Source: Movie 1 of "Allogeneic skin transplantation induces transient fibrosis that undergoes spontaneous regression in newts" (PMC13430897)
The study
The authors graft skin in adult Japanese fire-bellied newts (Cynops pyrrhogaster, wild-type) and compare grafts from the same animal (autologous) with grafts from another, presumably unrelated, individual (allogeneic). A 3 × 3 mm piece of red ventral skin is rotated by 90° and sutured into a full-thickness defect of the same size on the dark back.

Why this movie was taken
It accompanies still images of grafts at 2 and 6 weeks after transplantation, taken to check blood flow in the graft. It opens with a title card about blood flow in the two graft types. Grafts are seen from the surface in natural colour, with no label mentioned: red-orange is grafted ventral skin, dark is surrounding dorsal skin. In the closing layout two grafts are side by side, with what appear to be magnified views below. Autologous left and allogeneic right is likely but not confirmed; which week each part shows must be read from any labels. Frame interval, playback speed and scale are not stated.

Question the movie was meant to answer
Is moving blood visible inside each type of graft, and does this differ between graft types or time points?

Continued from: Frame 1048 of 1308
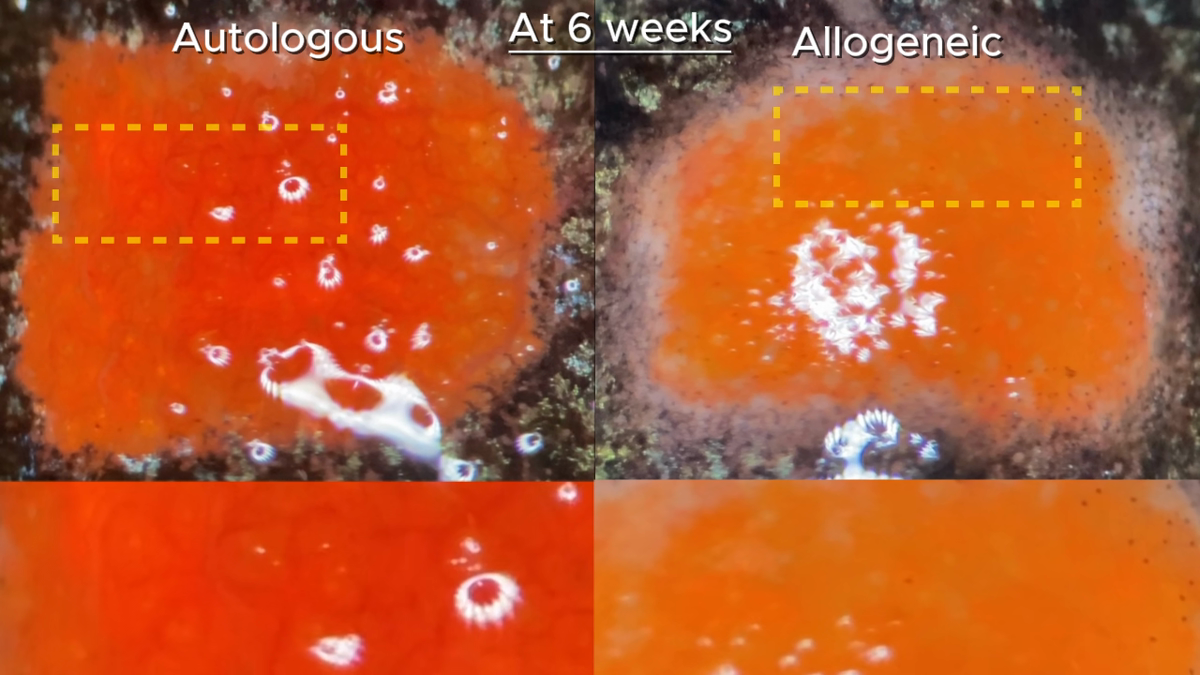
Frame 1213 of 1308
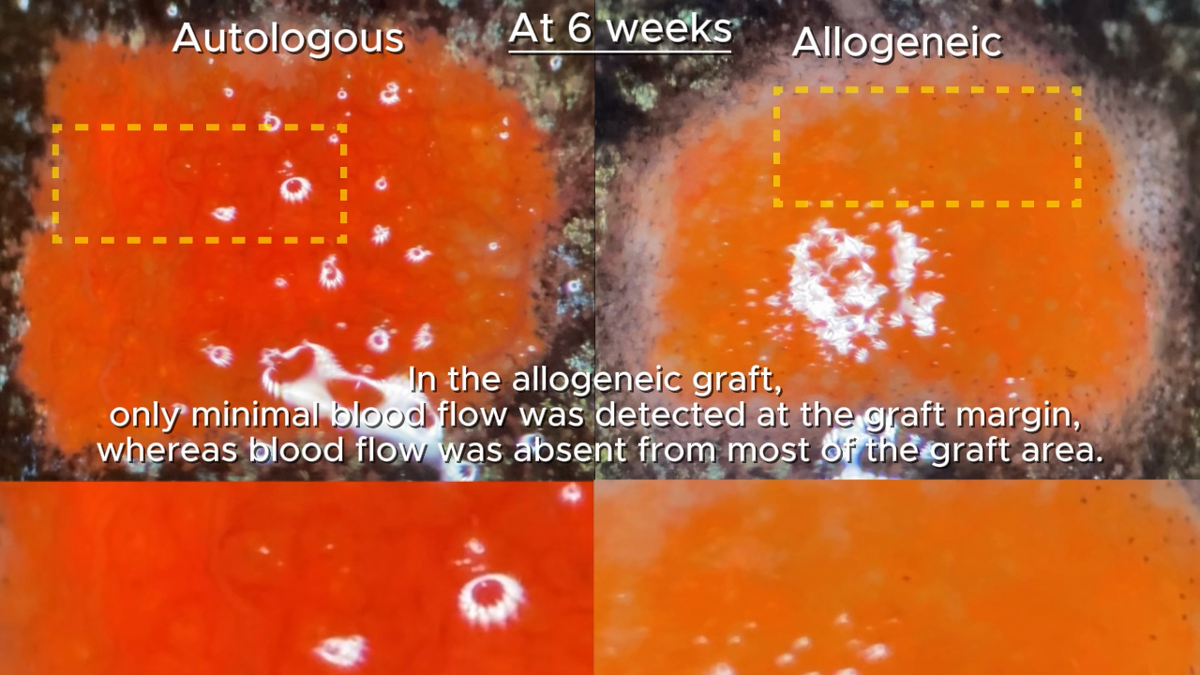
The two grafts differ plainly in circulation: blood keeps running through the autologous vessels in fixed directions, while the allogeneic close-up shows no directed movement and stays cloudy up to its pale corner, without connected lines. The autologous close-up's flow is fainter than in the whole-graft view, but its curving, looping lines hold their places.

The new caption reports minimal flow at the allogeneic margin and none across most of the graft, so the authors find a trace of circulation that I could not confirm; the few hints of movement at the edge did not repeat through the recording. A perfused rim around a still interior would fit immune loss of donor vessels, with host vessels, whose endothelium carries no foreign MHC, supplying the edge. The last donor capillaries fed directly from the host could leave the same pattern. The diffuse pinkish-red patch inside the pale zone could belong to this rim, but no vessel can be resolved there.

The interior would then depend on diffusion and oxygen taken up through the surface, which may help explain its surviving pigment. Neither graft's pigment or border changes.

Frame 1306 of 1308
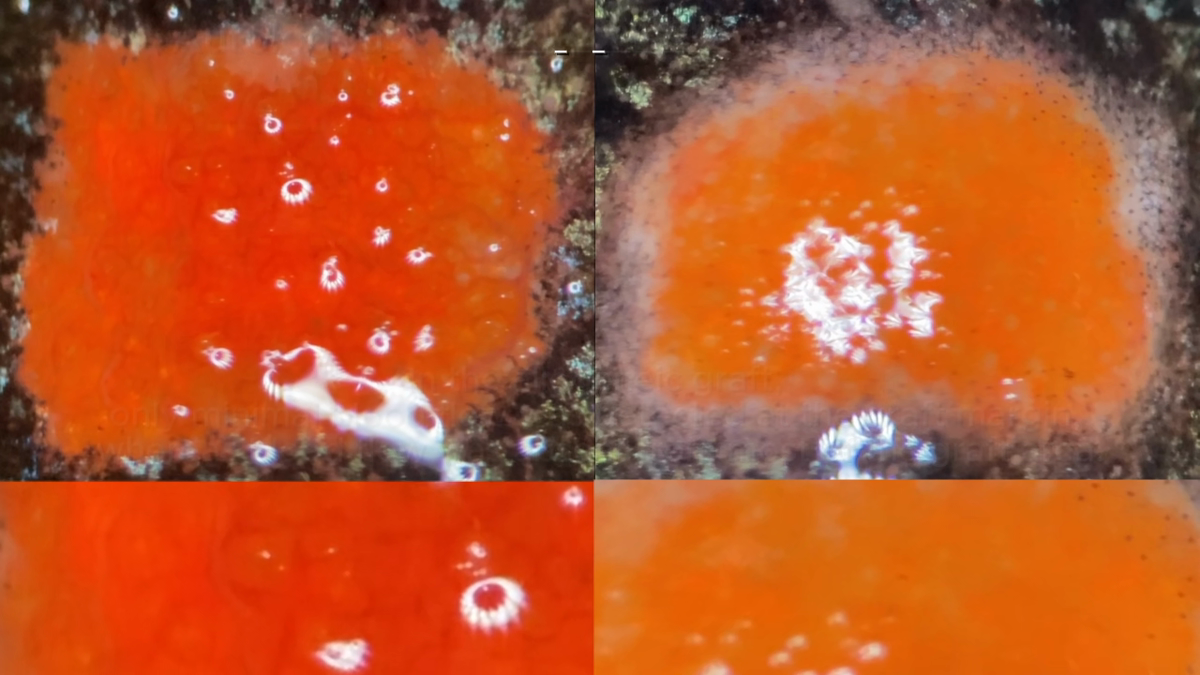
Blood is still moving in the autologous graft at the end, and none can be followed in the allogeneic one. The brief sideways shift of the allogeneic graft is the earlier body movement replayed, not a new event, and pigment and margins do not change, as expected when rejection takes days to weeks. With the captions gone, the allogeneic graft's pale zone can be followed around its whole border, including the lower edge, where dark specks crowd toward the host and thin out inward. A complete ring argues against one badly healed edge. It fits donor pigment loss or shrinkage from all sides, with host melanophores perhaps moving in behind, although slow repigmentation remains possible. The autologous graft meets dark host skin almost directly and keeps its looping dermal lines.

Together with the 2-week views, where blood ran through both grafts, the best reading is that both gained a circulation, then the allogeneic type lost most of it, while its pigmented tissue outlasted the flow. Immune injury to donor endothelium is the likely cause, but the movie shows the lost circulation and not the attack.

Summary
Grafted belly skin must reconnect to host blood vessels, and foreign skin must then also withstand host immunity. The movie shows one short recording per age, each replayed (restarting near frames 304 and 487 at 2 weeks and 1031 at 6 weeks); whether the animals are the same is not stated.

At 2 weeks (about frames 124–664), both grafts were living, pigmented tissue with pale healing margins, and blood moved through both. The allogeneic graft held a branching dermal network in its interior, with most clearly directed branches carrying blood away from a longer vessel, probably an arteriole. The autologous graft's vessels were partly hidden by dense pigment, but flow revealed them.

At 6 weeks (about frames 754–1306), the grafts had diverged. The autologous graft met dark host skin almost directly, kept curving, looping lines and still carried moving blood. The allogeneic graft had a pale ring around it and a cloudy interior without a visible network or detectable flow, yet kept much of its pigment.

The best reading is that both graft types gained circulation, then the allogeneic type lost most of it, probably through immune injury to donor vessels. Earlier newt work fits: skin grafted between individuals survived until blood flow had recovered, then degraded slowly, possibly through rejection (PMC8698868). Nothing grew or regressed visibly within either recording.

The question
Yes, for the main comparison. In continuous playback, packets of contrast, probably red cells and gaps between them, travel in fixed directions along vessels in both grafts at 2 weeks (frames 142–655). In the allogeneic close-up, 31 of 40 vessel segments examined showed it. At 6 weeks, flow persists in the autologous graft (frames 757–1296), where 12 of 56 segments moved consistently in three successive windows, against 0 of 43 in the allogeneic graft, margins included.

This agrees with the authors' captions except that the minimal marginal flow they report in the allogeneic graft could not be confirmed. Haze or thickened tissue could still hide slow or deep allogeneic flow, individual cells are not resolved, and one example per condition limits generality.

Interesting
1. Allogeneic pigment outlasts detectable flow (frames 823–1306). Donor endothelium may be lost before pigment cells, with oxygen crossing the thin skin keeping the tissue alive. In mouse lung allografts endothelium is damaged early (PMC13260051), but T-cell rejection can also spare it (PMC12259266). Fairly sure of the pattern, unsure of the cause. Test with weekly flow imaging, endothelial and cell-death staining, and reduced surface oxygen.

2. A pale ring with dark specks surrounds the allogeneic graft at 6 weeks (frame 1306). It could mark inward donor pigment loss, shrinkage or slow repigmentation, and the specks could be host melanophores or gland openings. Sure of the ring, unsure of its origin. Test by serial imaging of one graft, histology, and transplants between labelled and unlabelled newts.

3. In the allogeneic close-up at 2 weeks, 18 of the 23 branches running clearly toward or away from the long central vessel flow away from it (frames 505–655). It may be a feeding arteriole, perhaps a donor vessel rejoined to a host artery. Sure of the directions, less sure of the vessel's identity, because its own flow is not resolved. Test by tracing the vessel across the graft border and labelling donor endothelium.

